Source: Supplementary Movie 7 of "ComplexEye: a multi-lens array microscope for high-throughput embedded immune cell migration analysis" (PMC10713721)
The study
The authors build a microscope with 16 small lenses that moves beneath a stationary multi-well plate, and use it to film human blood neutrophils and test 1000 known bioactive compounds on their response to the bacterial peptide fMLP, a migration stimulus.

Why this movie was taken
It shows example wells from the compound screen. Neutrophils freshly isolated from healthy donors were plated in 384-well plates. Six panels: top row, fMLP alone (stimulated control), PBS (unstimulated control) and fMLP plus compound R10 C7; bottom row, fMLP plus compounds R1 H6, R5 A3 and R1 F4. Compound names are positions in the screen. Stated screen doses are 10 nM fMLP and 5 µM compound in 0.1% DMSO. The percentages printed above the panels are the authors' own scores, not something to describe. Imaging is bright-field, with no fluorescent marker, at 37 °C, one frame every 8 s for about 1 h; the clock reads h:min:s. Scale bar 50 µm.

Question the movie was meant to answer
How do neutrophils given fMLP plus each compound move, compared with fMLP alone and with PBS?

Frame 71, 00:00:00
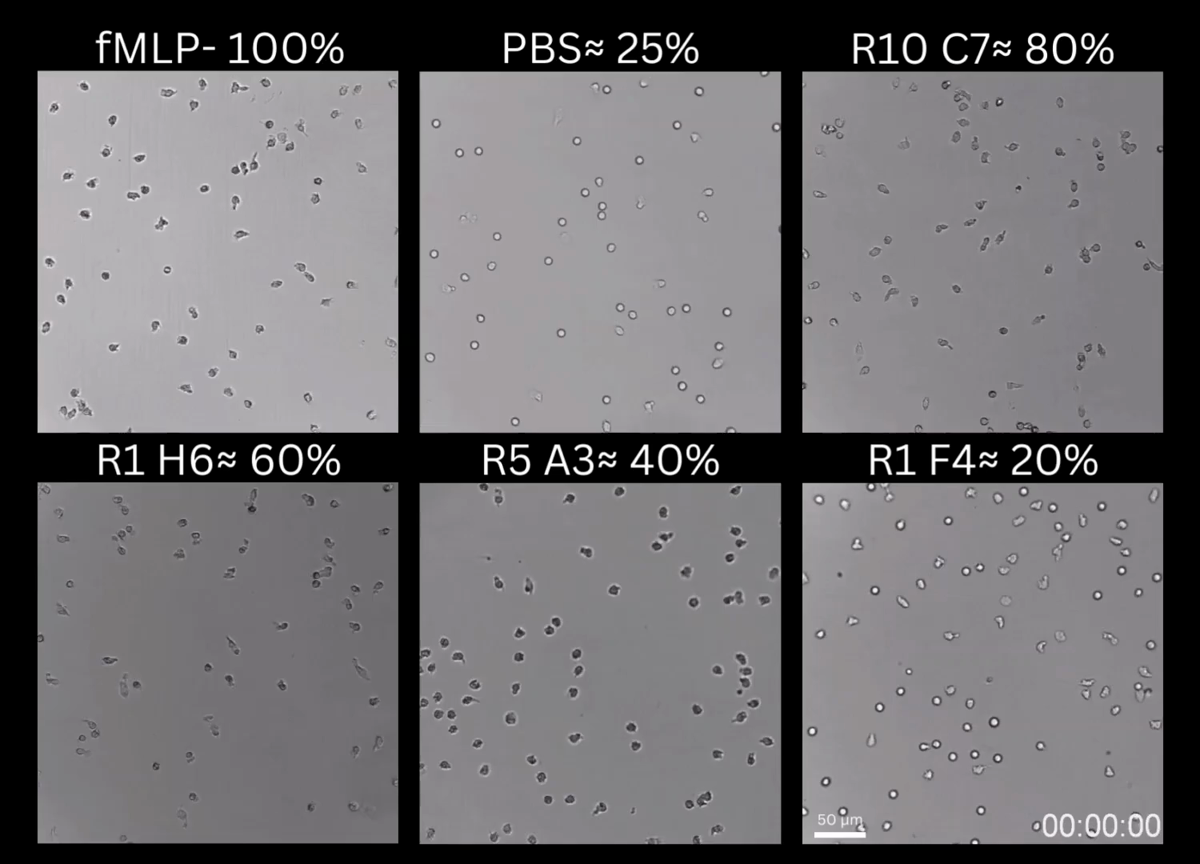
These are human blood neutrophils, short-lived cells that crawl toward infection. fMLP mimics peptides shed by bacteria. Known from other work, it binds mainly the receptor FPR1, whose Gi signalling activates PI3K and Rac, driving Arp2/3-based actin growth into a leading edge, while RhoA and myosin II contract the rear into a uropod. With no gradient source described, the peptide probably triggers chemokinesis, faster crawling without a shared direction. The compounds test which steps this response needs: one could block sensing, polarity, adhesion or contraction, or simply harm the cells.

The cells have already diverged at clock zero, so stimulation presumably began before recording. Most PBS neutrophils are round and smooth-edged, as expected of resting cells, though about a third are flattened or irregular, perhaps activated by isolation or contact with the plate. Under fMLP alone, many cells are angular with small protrusions. R10 C7 and R1 H6 cells also break symmetry, and several in R1 H6 are drawn out with tapered ends, so these compounds have not abolished polarisation. R5 A3 cells are mostly compact, with short projections on some. R1 F4 holds a mixture of round and misshapen cells, suggesting a partial shape response. Shape alone does not show migration; the following frames must reveal which cells actually travel.

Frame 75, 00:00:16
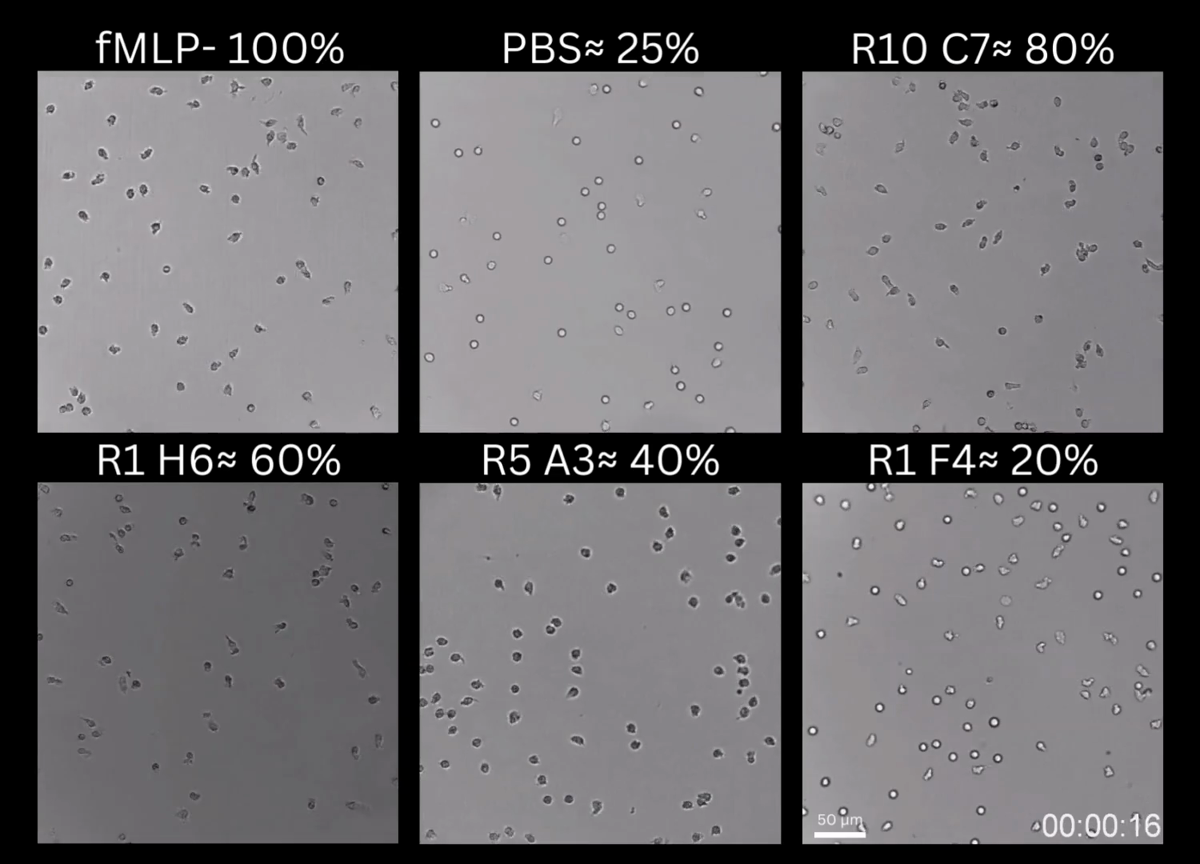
The fMLP-treated neutrophils are now seen to move, so their angular shapes reflect working motility. Most change outline and shift by only about 2 µm, well under a cell length, in different directions, while a few round neighbours stay put. That scatter fits chemokinesis: each cell probably builds its own actin-rich front and pulls its rear forward. Nearly all the change falls in the last 8 s in every well except R1 F4, because the opening image is repeated, so this is no shared pause and speeds cannot be judged yet.

Round PBS cells hold position, and only flattened ones change outline, consistent with little actin-driven protrusion at rest. R10 C7 and R1 H6 cells reshape and some advance a little, so both retain at least part of the machinery. R5 A3 cells remodel almost as strongly as fMLP cells and shift nearly as far, so this compound has not stopped protrusion. In R1 F4, irregular cells remodel their edges almost in place, hinting that protrusion persists without effective traction or stable polarity, though 16 s is too short to separate slow from blocked migration.

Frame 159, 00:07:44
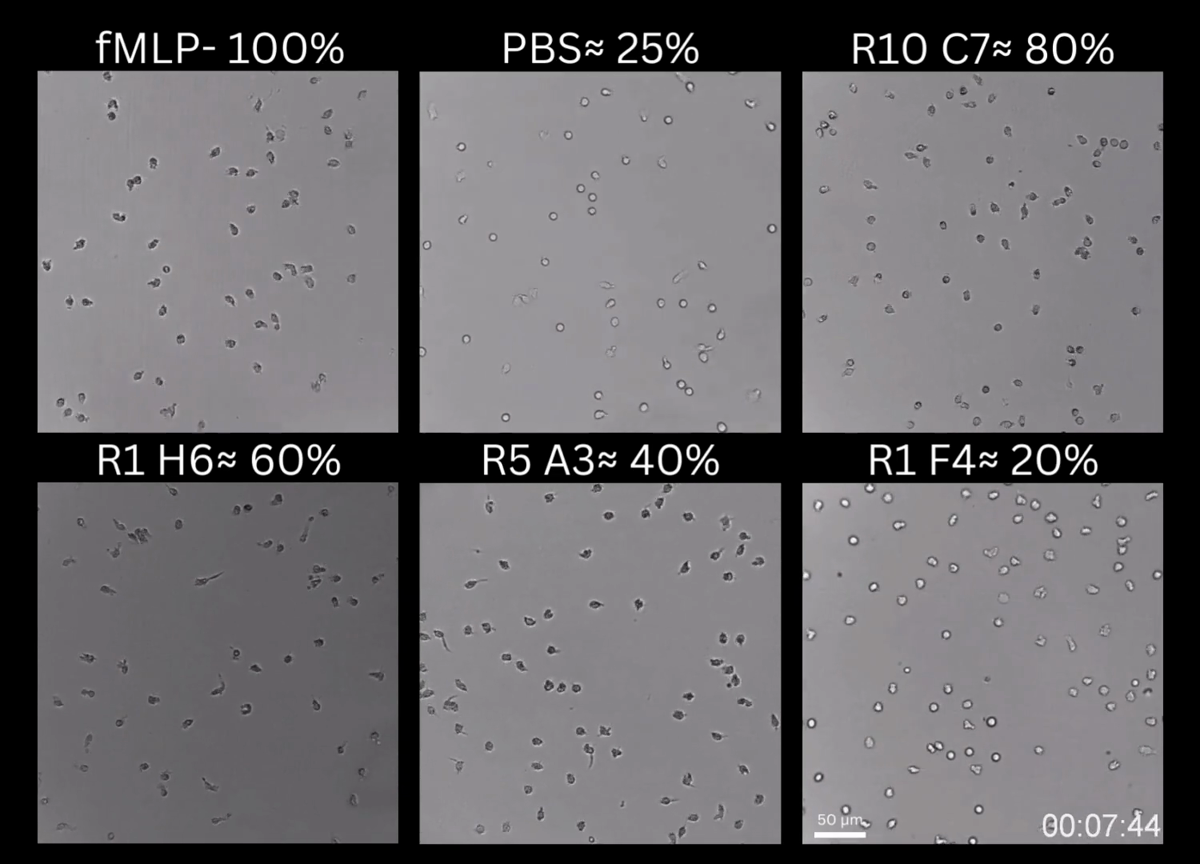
The fMLP-stimulated neutrophils keep crawling for minutes, redistributing by several cell lengths with no common heading. Two in three move more than 6 µm in any two minutes. This supports sustained chemokinesis, presumably through repeated actin protrusion at the front and contraction at the rear. In PBS, most round cells keep their relative spacing while shifting together by about one cell diameter; that is probably plate or fluid drift, which R5 A3 shares, and not crawling. Roughly a third of PBS cells do crawl spontaneously, some of them stretched.

R10 C7 cells polarise but travel little. Only about three in ten cover 6 µm in two minutes, no more than in PBS, and many look compact, so the compound is holding back locomotion and leaving symmetry breaking possible. R5 A3 cells are far more mobile, nearly matching fMLP cells: their original groupings break up, and several now trail thin tails. Some R1 H6 cells carry even longer tails. Their fronts evidently advance, while the rear probably releases late, through weak RhoA–myosin contraction or persistent adhesion; brief tails can also occur in normal crawling.

R1 F4 cells keep changing outline, but most stay near their starting places. This strengthens the case for protrusion uncoupled from productive traction or stable polarity.

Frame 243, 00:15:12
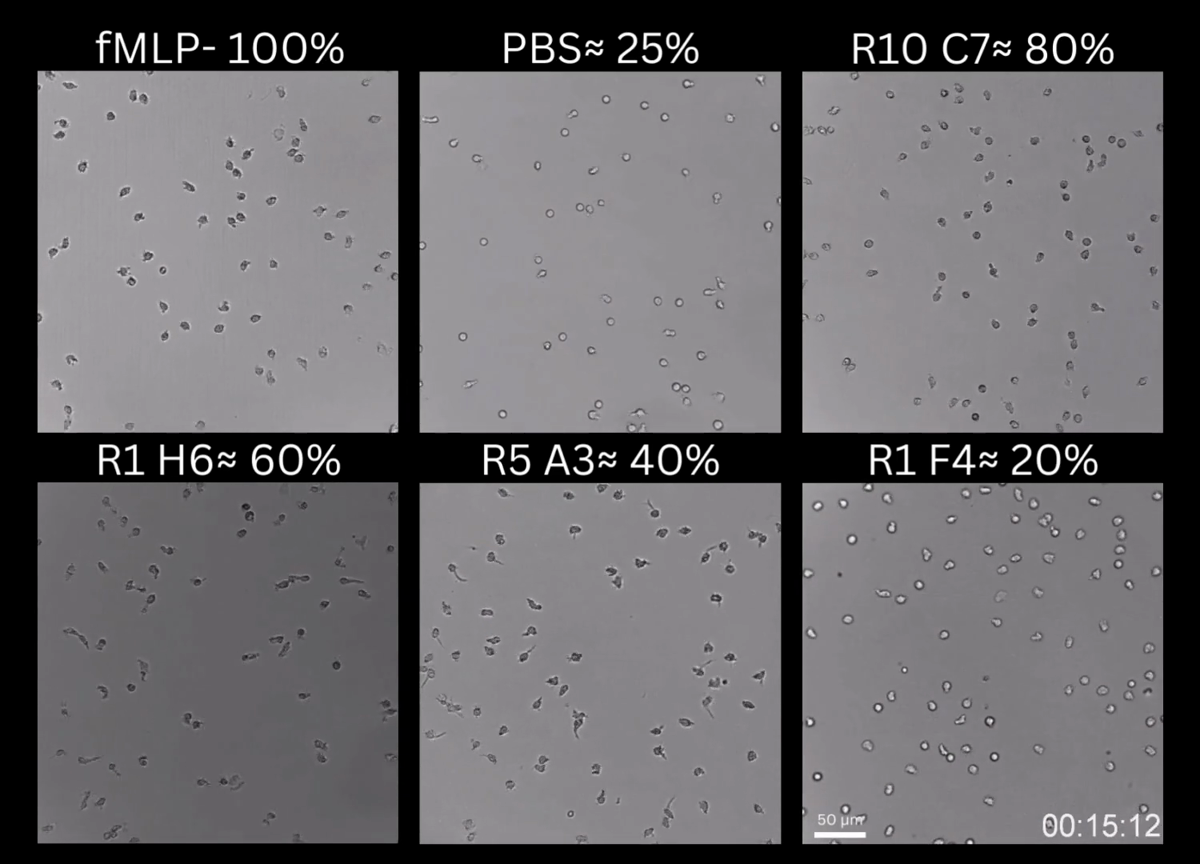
Rear release now looks like the step that sets R5 A3 and R1 H6 apart. R5 A3 neutrophils keep changing places, as readily as fMLP cells, but many more now drag thin tails, and in R1 H6 several bodies are stretched to a few cell lengths. Both sets of cells evidently still protrude and grip. Their rears probably detach late, so a front must pull against its own anchored tail. In other work, defects in RhoA, ROCK or myosin IIA block uropod retraction and leave elongated neutrophils [PMC9630475], but persistent integrin adhesion would look similar.

Cells given fMLP alone stay short and keep scattering, so front advance and rear retraction remain coupled. R10 C7 cells are compact too, but most barely shift: about three in ten travel, fewer than in PBS over the same minutes, so this compound still limits movement without leaving tails.

Most R1 F4 cells still occupy nearly the same sites after 15 min while their outlines change, so they are alive but gain little ground. Their bright centres and dark rims resemble those of round PBS cells, perhaps because they spread poorly, though focus could contribute. Most PBS cells remain round and still, while a third or more stretch or change neighbours spontaneously.

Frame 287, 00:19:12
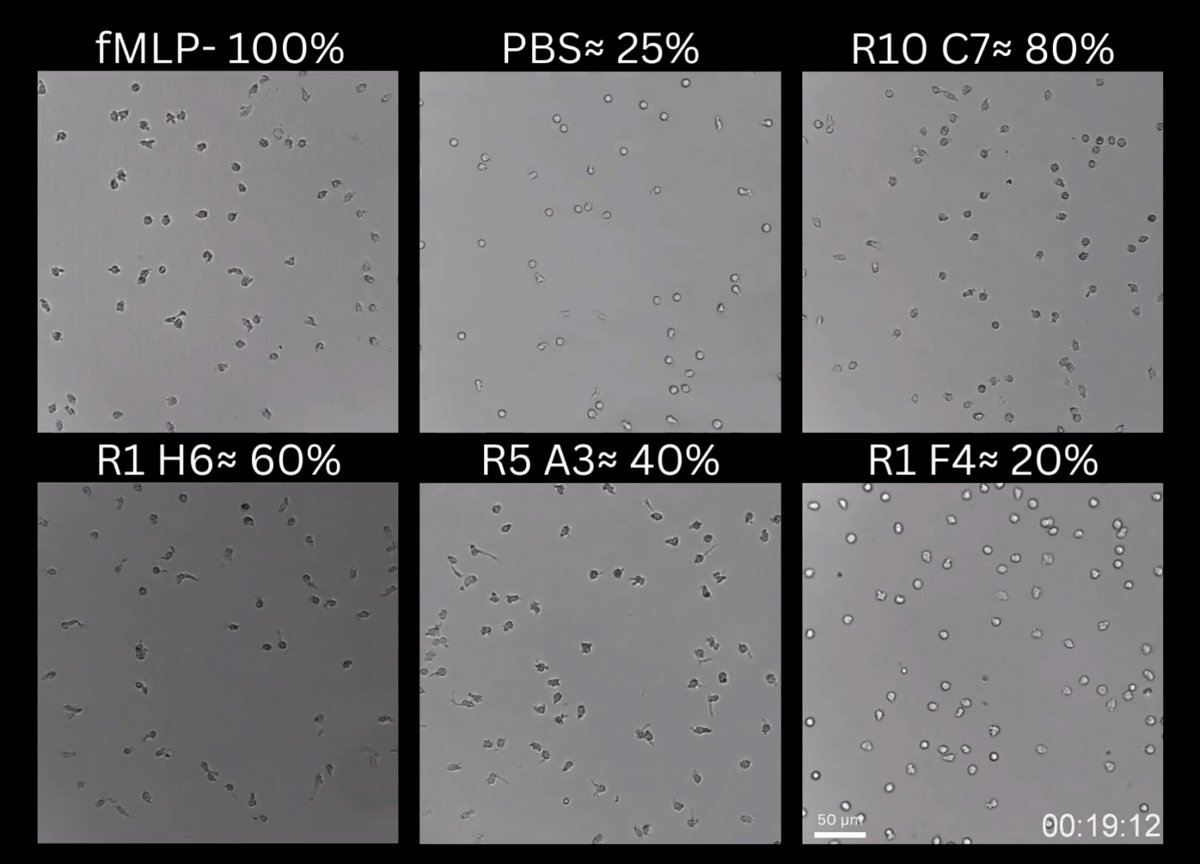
The R1 H6 neutrophils can evidently complete rear release, only late or intermittently. The very stretched bodies of four minutes ago are gone, and most cells are now short, with thin tails on a few, while the population has rearranged. This softens my earlier emphasis: their rears are probably slow to detach rather than unable to contract, perhaps letting go once tension overcomes adhesion. R5 A3 cells still trail tails, and several are spiky, with projections on more than one side. About two in three have moved more than a body length, but some barely move, as if competing fronts or a held rear limit net travel.

R1 F4 cells give the cleanest arrest: nearly every cell keeps its site and neighbours while its outline ripples. Cortical actin is therefore probably still active without a stable front or useful grip; the images cannot tell which.

fMLP cells keep scattering. Most R10 C7 cells stay parked and only about a quarter relocate by more than a body length, about as many as the spontaneous movers in PBS, where the round cells mostly hold position.

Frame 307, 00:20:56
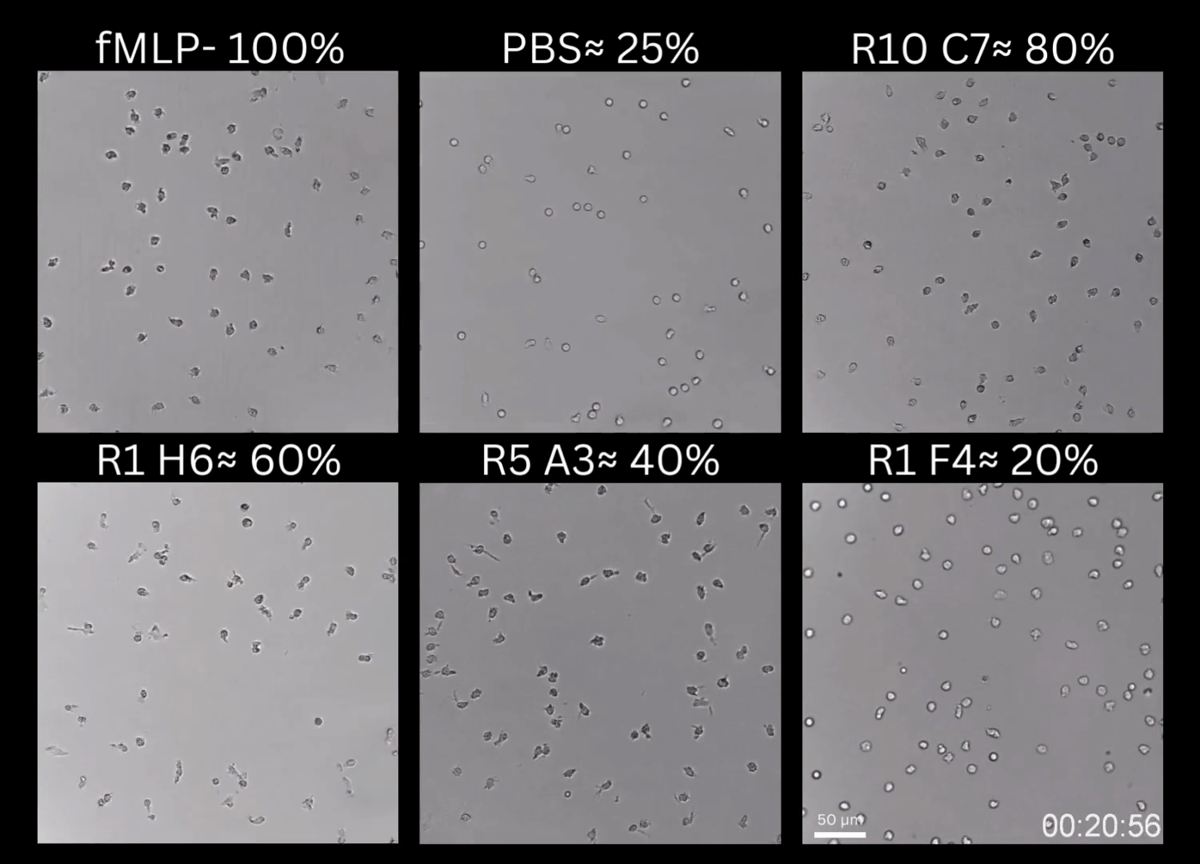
Rear release in the R1 H6 neutrophils now looks like a repeated cycle. Near the middle of the well, cells draw out into long bodies and then shorten again, all within about a minute, and others relocate around them. This supports delayed rather than lost rear retraction: the front probably advances until tension frees or contracts the uropod. The frames do not show whether the compound slows myosin or strengthens adhesion.

R5 A3 cells release less readily. At least two keep a tail throughout while their bodies stay close to where they began, although neighbours reposition. A persistent rear anchor would explain their poor travel, but weak fronts could contribute.

fMLP cells reshuffle extensively in under two minutes while staying short, so protrusion and retraction keep pace. R10 C7 mixes travellers with a parked row of cells. R1 F4 cells still deform in place, one becoming lobed on several sides, which fits competing protrusions without a dominant front. PBS is essentially unchanged, with its few spontaneous movers.

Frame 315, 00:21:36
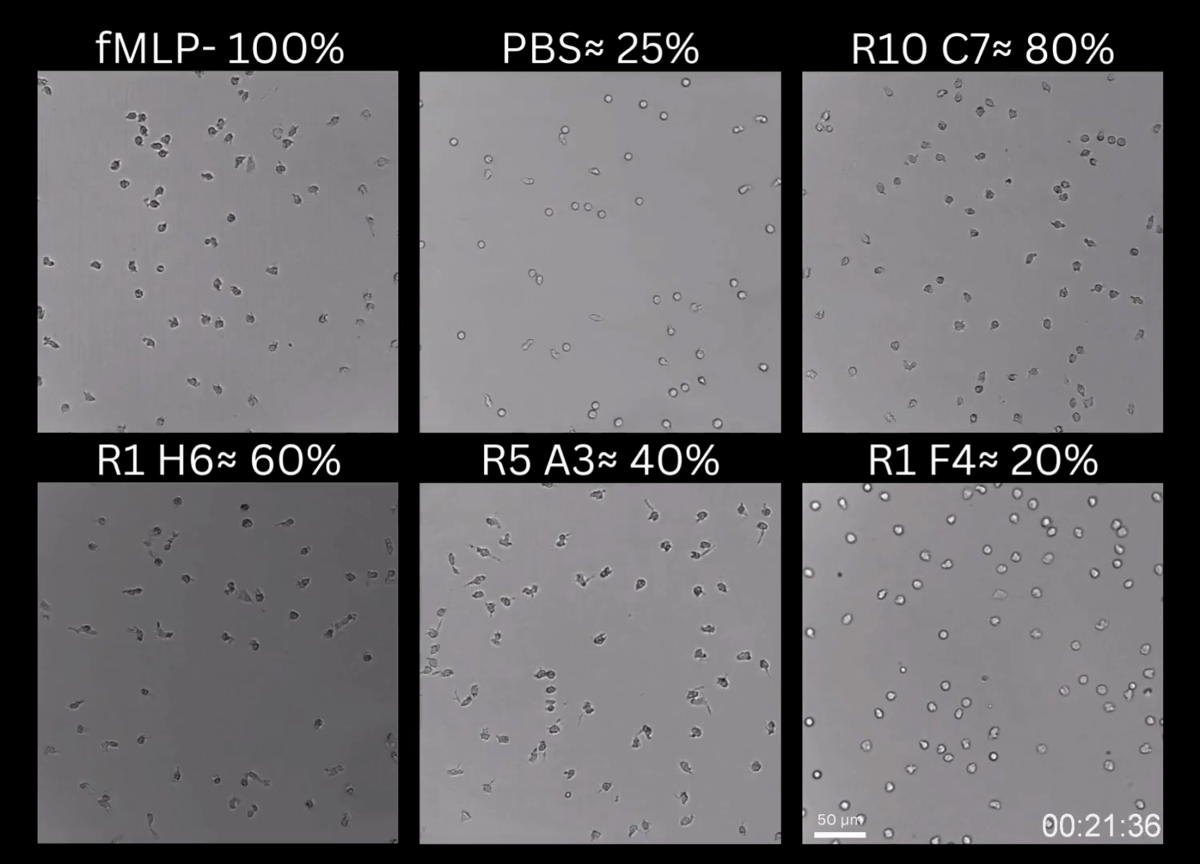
The R1 H6 neutrophils still build broad fronts: near the middle of the well and in a cluster toward its upper left, cells spread thin, pale sheets beside denser bodies. These look like lamellipodia, so Rac–Arp2/3-driven protrusion is probably intact. Toward the other side, an apparently long body forms when two neighbours bridge the gap between them, so some of the stretching I read as a repeated rear-release cycle may be cell contact. One tailed cell, however, barely advances, which still supports slow detachment. The well's sudden darkening is an illumination change and not a cell response.

R5 A3 cells keep their tails while their bodies shift only a little, consistent with rears that stay anchored. Many fMLP cells travel about a body length in 40 s without long tails, whereas R10 C7 mixes similar movers with its parked row. R1 F4 cells hold their sites with subtle outline changes, and PBS cells stay mostly round and stationary.

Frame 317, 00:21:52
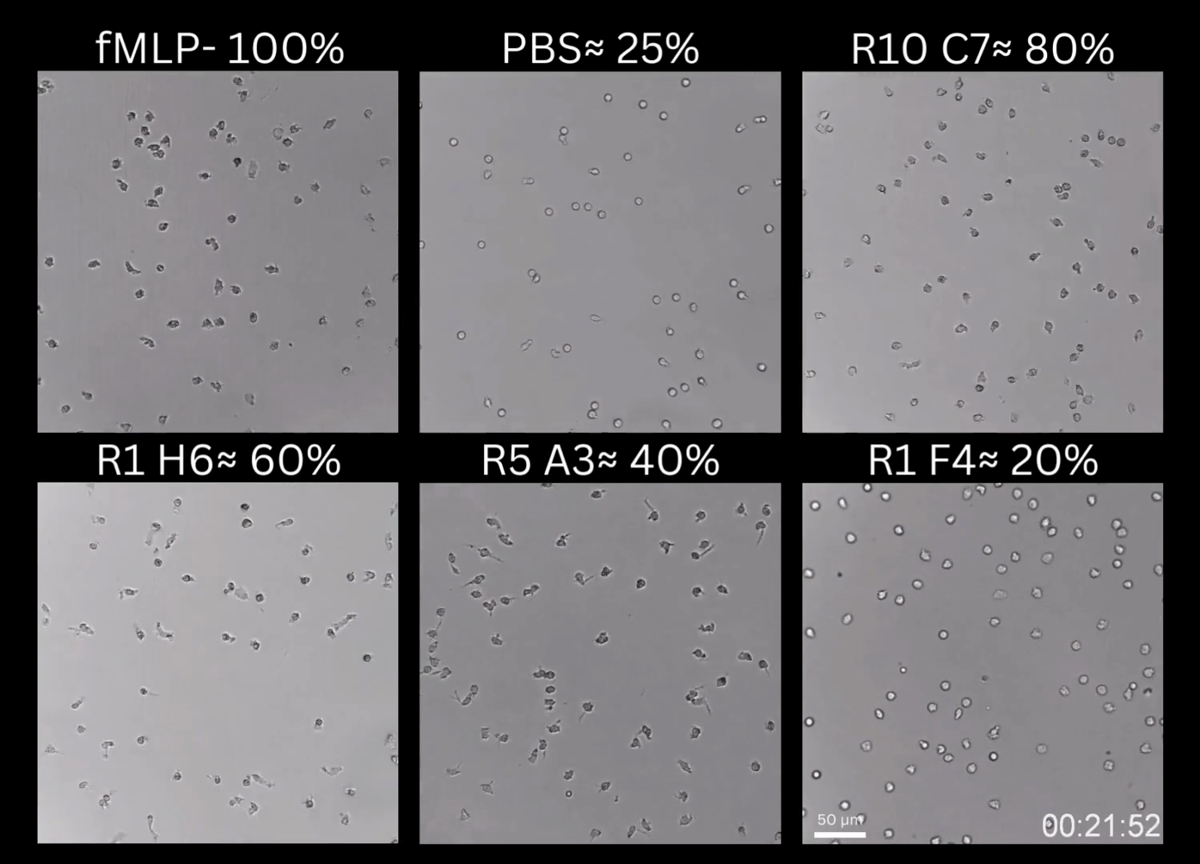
Over these 16 s the R1 H6 neutrophils mostly remodel their edges while their bodies stay nearly in place. Near the middle of the well, a dense cell has separated slightly from the pale sheet beside it, rounded up and kept a thin trailing strand. The sheet stays with the cell on its other side, so it was probably not the dense cell's lamellipodium, as my last note could imply. The strand fits slow rear detachment, or a tether left as the two cells parted. The long bridged body persists, and another cell keeps its tail with little advance. The well's brightness has recovered without a matching change in the cells, which supports an illumination cause.

fMLP cells make mostly sub-body-length moves and reshape; one flattened cell becomes compact. R5 A3 tails persist, as expected if their rears remain anchored. R10 C7, PBS and R1 F4 change little, so this interval adds nothing about their longer-term migration.

